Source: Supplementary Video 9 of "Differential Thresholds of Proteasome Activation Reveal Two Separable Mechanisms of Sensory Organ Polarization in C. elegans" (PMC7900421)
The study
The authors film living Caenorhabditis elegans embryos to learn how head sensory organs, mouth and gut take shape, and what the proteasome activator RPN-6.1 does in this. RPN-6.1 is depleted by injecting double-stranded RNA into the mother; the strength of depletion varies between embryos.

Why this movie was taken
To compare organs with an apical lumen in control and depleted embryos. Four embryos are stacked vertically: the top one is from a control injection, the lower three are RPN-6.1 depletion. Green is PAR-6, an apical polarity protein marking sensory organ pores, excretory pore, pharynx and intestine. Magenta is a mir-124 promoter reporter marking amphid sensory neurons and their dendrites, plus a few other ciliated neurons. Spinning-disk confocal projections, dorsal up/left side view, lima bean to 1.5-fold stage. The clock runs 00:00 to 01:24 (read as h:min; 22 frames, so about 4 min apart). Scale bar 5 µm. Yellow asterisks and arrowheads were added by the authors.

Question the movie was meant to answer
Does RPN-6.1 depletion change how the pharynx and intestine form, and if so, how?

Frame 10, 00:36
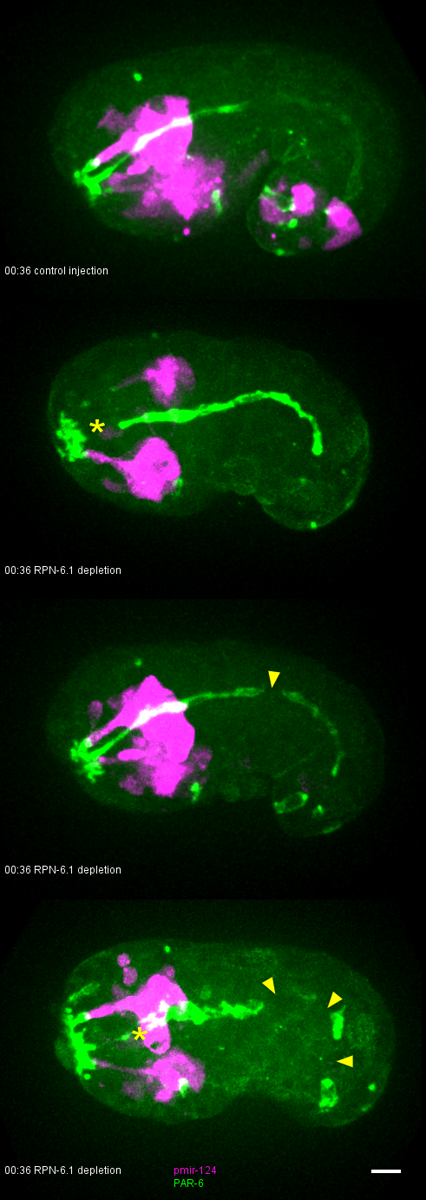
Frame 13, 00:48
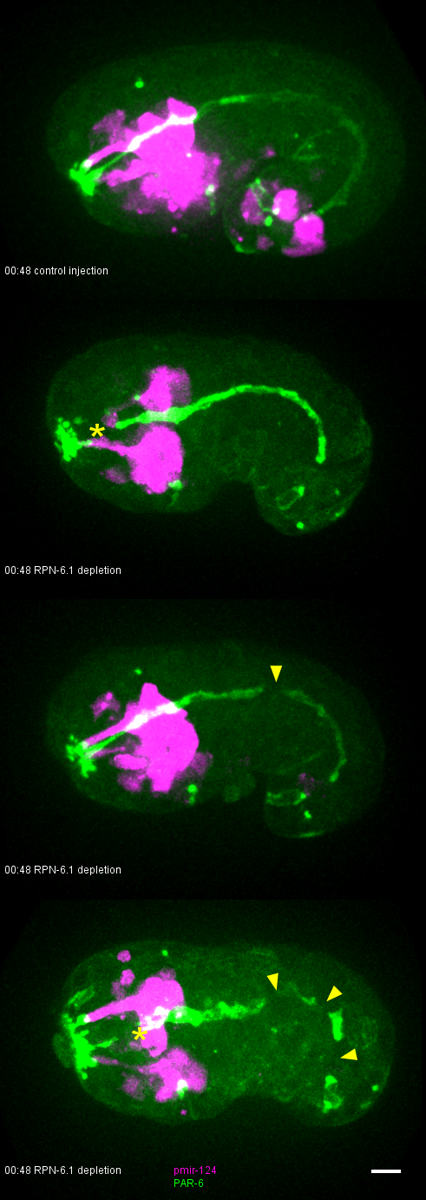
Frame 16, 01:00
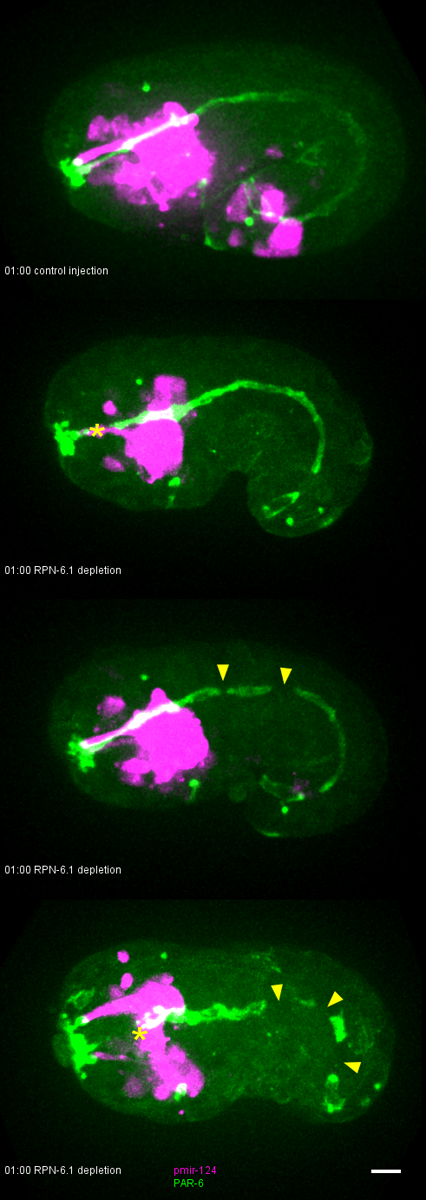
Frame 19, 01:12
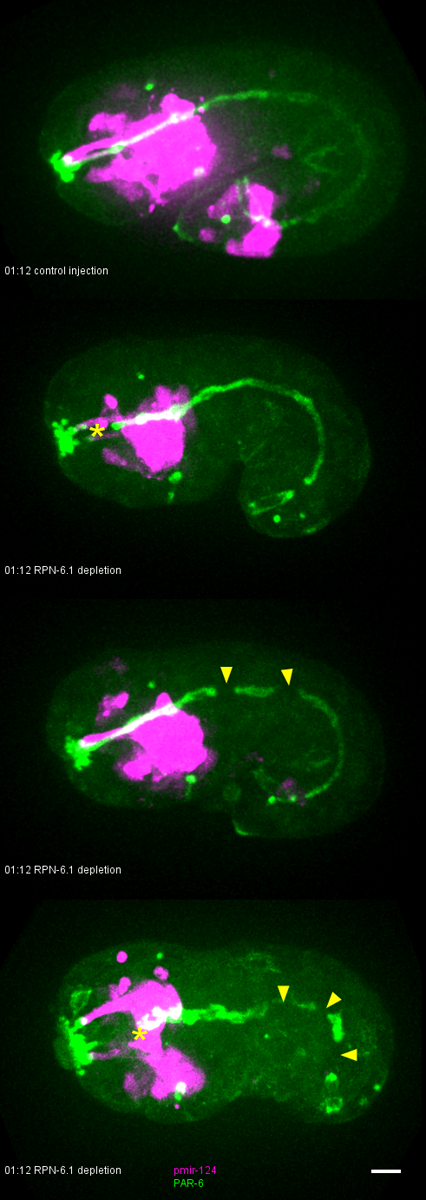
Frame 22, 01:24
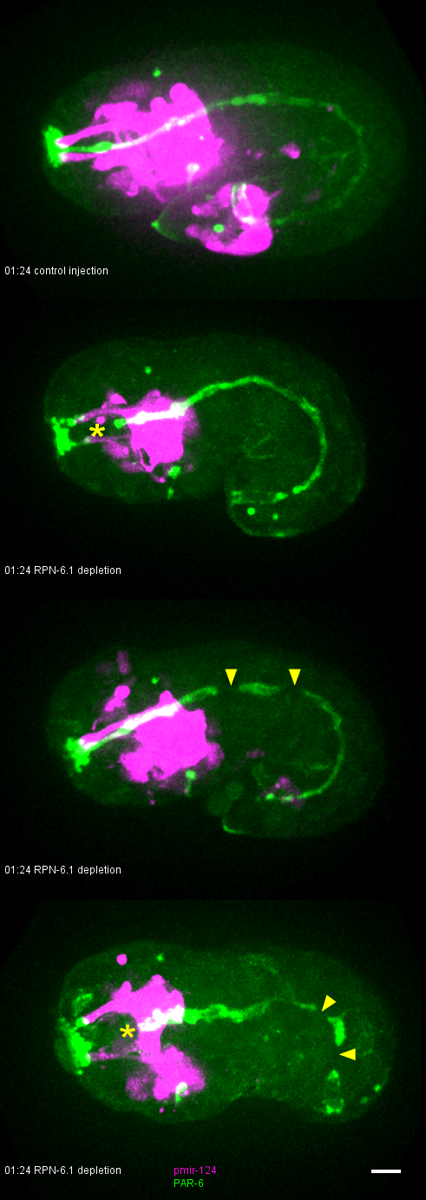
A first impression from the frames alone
A continuous apical tract splits and leaves a short island that keeps its PAR-6. Seen: the tract thins at about 00:56, parts by 01:00, and the new gap widens while the island between two gaps becomes compact and blunt rather than dispersing. The split lies close to the older break. Inference: cells inside the island stay coupled while attachment to neighbours fails, perhaps at a pharynx-valve or valve-gut boundary under elongation stretch. It may instead be loss of PAR-6 from one set of cells without physical separation.

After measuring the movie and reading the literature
Embryonic gut line parts, leaving a fragment
In one of six worm embryos lacking enough of a proteasome activator, the polarity-protein line along the forming gut narrowed to a thread near the pharynx-gut boundary and parted within about eight minutes, leaving a short fragment between two gaps, an event the authors had already marked with an arrowhead.

What cannot be tested comes first: this movie has no junction, membrane or cell-identity marker and no force measurement, so the cause of the split and the cells involved stay inferred.

The worm's digestive tract joins pharynx, a short valve and intestine, whose apical surfaces must form one continuous line. In the second depleted embryo that line already has a gap at frame 1. The first reader noted a second gap that leaves an island. This is correct, in 1 of 6 distinct depleted embryos viewed and not in the control. The authors saw it: their second arrowhead appears at frame 16, and Figure 6B shows one arrowhead up to 40 min and two from 60 min.

Measurement adds the course. A neck is visible from frame 8-9, earlier than stated, and its signal falls from about 60 to 34 at 00:56, 19 at 01:00 and background at 01:04. The gap jumps from 3.6 to 13.6 px in one step and plateaus near 20 px, about 3.4 µm. The island shortens from 7.9 to 7.1 µm and then holds. Both ends brighten. Summed PAR-6 is 46.5 +/- 2.3k before and 49.4 +/- 3.6k after, where losing the neck predicts 36.5k. A break with retraction therefore fits better than loss of PAR-6 in place.

Several results cut the other way. The stub's spring-back shrinks to about 5 px after drift correction and is gone by frame 19, the posterior tract brightens by about 14%, which could mask part of a loss, and the gap ends up as long as the earlier neck. Another depleted embryo closes a gap in the same period. The movement of the two sides of the old gap is only moderately correlated after correction (0.47).

The break lies near the control's pharynx-gut brightness step, and posterior extension speeds up around it; both are compatible with a stretched valve-gut boundary but do not prove it. 'Attachment to neighbours fails' is not shown. In PAR-6-depleted intestines, gaps appear during elongation without cell separation (PMC8245128); valve junction gaps occur in die-1 and hmr-1 mutants (PMC3764189).

The source text reports discontinuous intestines and a role in maintaining polarity, and its table scores one embryo as 'getting disrupted'. What is left as new is the time course of one split with PAR-6 retained. Verdict: real, already displayed, and close to a known kind of failure.

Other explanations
1) Loss of PAR-6 in place from the neck cells, without an apical break: about 28%. For: final gap (20 px) equals the neck length (about 19 px); the neck dims from frame 8-9; stub recoil does not last; overall brightening could mask part of a loss. Against: summed signal is 49.4 +/- 3.6k, not 36.5k; ends brighten.
2) Whole cells pulling apart: about 10%. For: abrupt opening, island moves back. Against: gap plateaus, old gap stable, no separation in the nearest literature case. Untestable here.
3) Tract leaving the imaged depth or focus: about 4%. Against: maximum projection, with stacks of 45 steps of 1 µm in most experiments; sharp bright ends lasting 7 frames; the real focus loss in the control looks different.
4) Normal remodelling or division-linked gap: about 3%. Against: control continuous; PAR-6 showed 0/10 gaps in wild-type star-cell divisions.

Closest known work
PMC7900421 (source, opened): same embryo, same break marked; kinetics not described.
PMC8245128 (Sallee et al. 2021, passages opened), nearest independent paper: gut-specific loss of PAR-6 or PKC-3 gives midline gaps that appear over time in single embryos during elongation, often at the anterior end, at cell-cell interfaces, in apical and junction proteins, without cell separation. Same: new gaps in an elongating apical line near the front of the gut. Different: PAR-6 is removed there and the time-lapse marker is a microtubule-organising protein; here PAR-6 is present and the proteasome activator is depleted.
PMC3764189 (Rasmussen et al. 2013, passages opened): die-1 and hmr-1 mutants have apical junction gaps at the valve. Same likely region; those images are of later or terminal stages.
PMC9845746 (intestinal polarity): listing only, not opened.
Left as new: the time course of one split with PAR-6 retained on both sides.

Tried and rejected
Independent repeat in Video 8: its second embryo is the same one, so not a replicate. Lasting snap-back of the stub: rejected after drift correction, since it recovers by frame 19. Strong mechanical coupling across the old gap: weakened, correlation falls from 0.66 to 0.47. Gap opening as a general trend: not supported, one depleted embryo closes a gap. Focus dropout: set aside using control frame 20. Distance from the tail: discarded, traced path ran off the tract. First signal budget used a moving neck boundary; replaced by fixed windows with an expected-loss value. Cell separation: not testable, membrane marker is in other embryos.

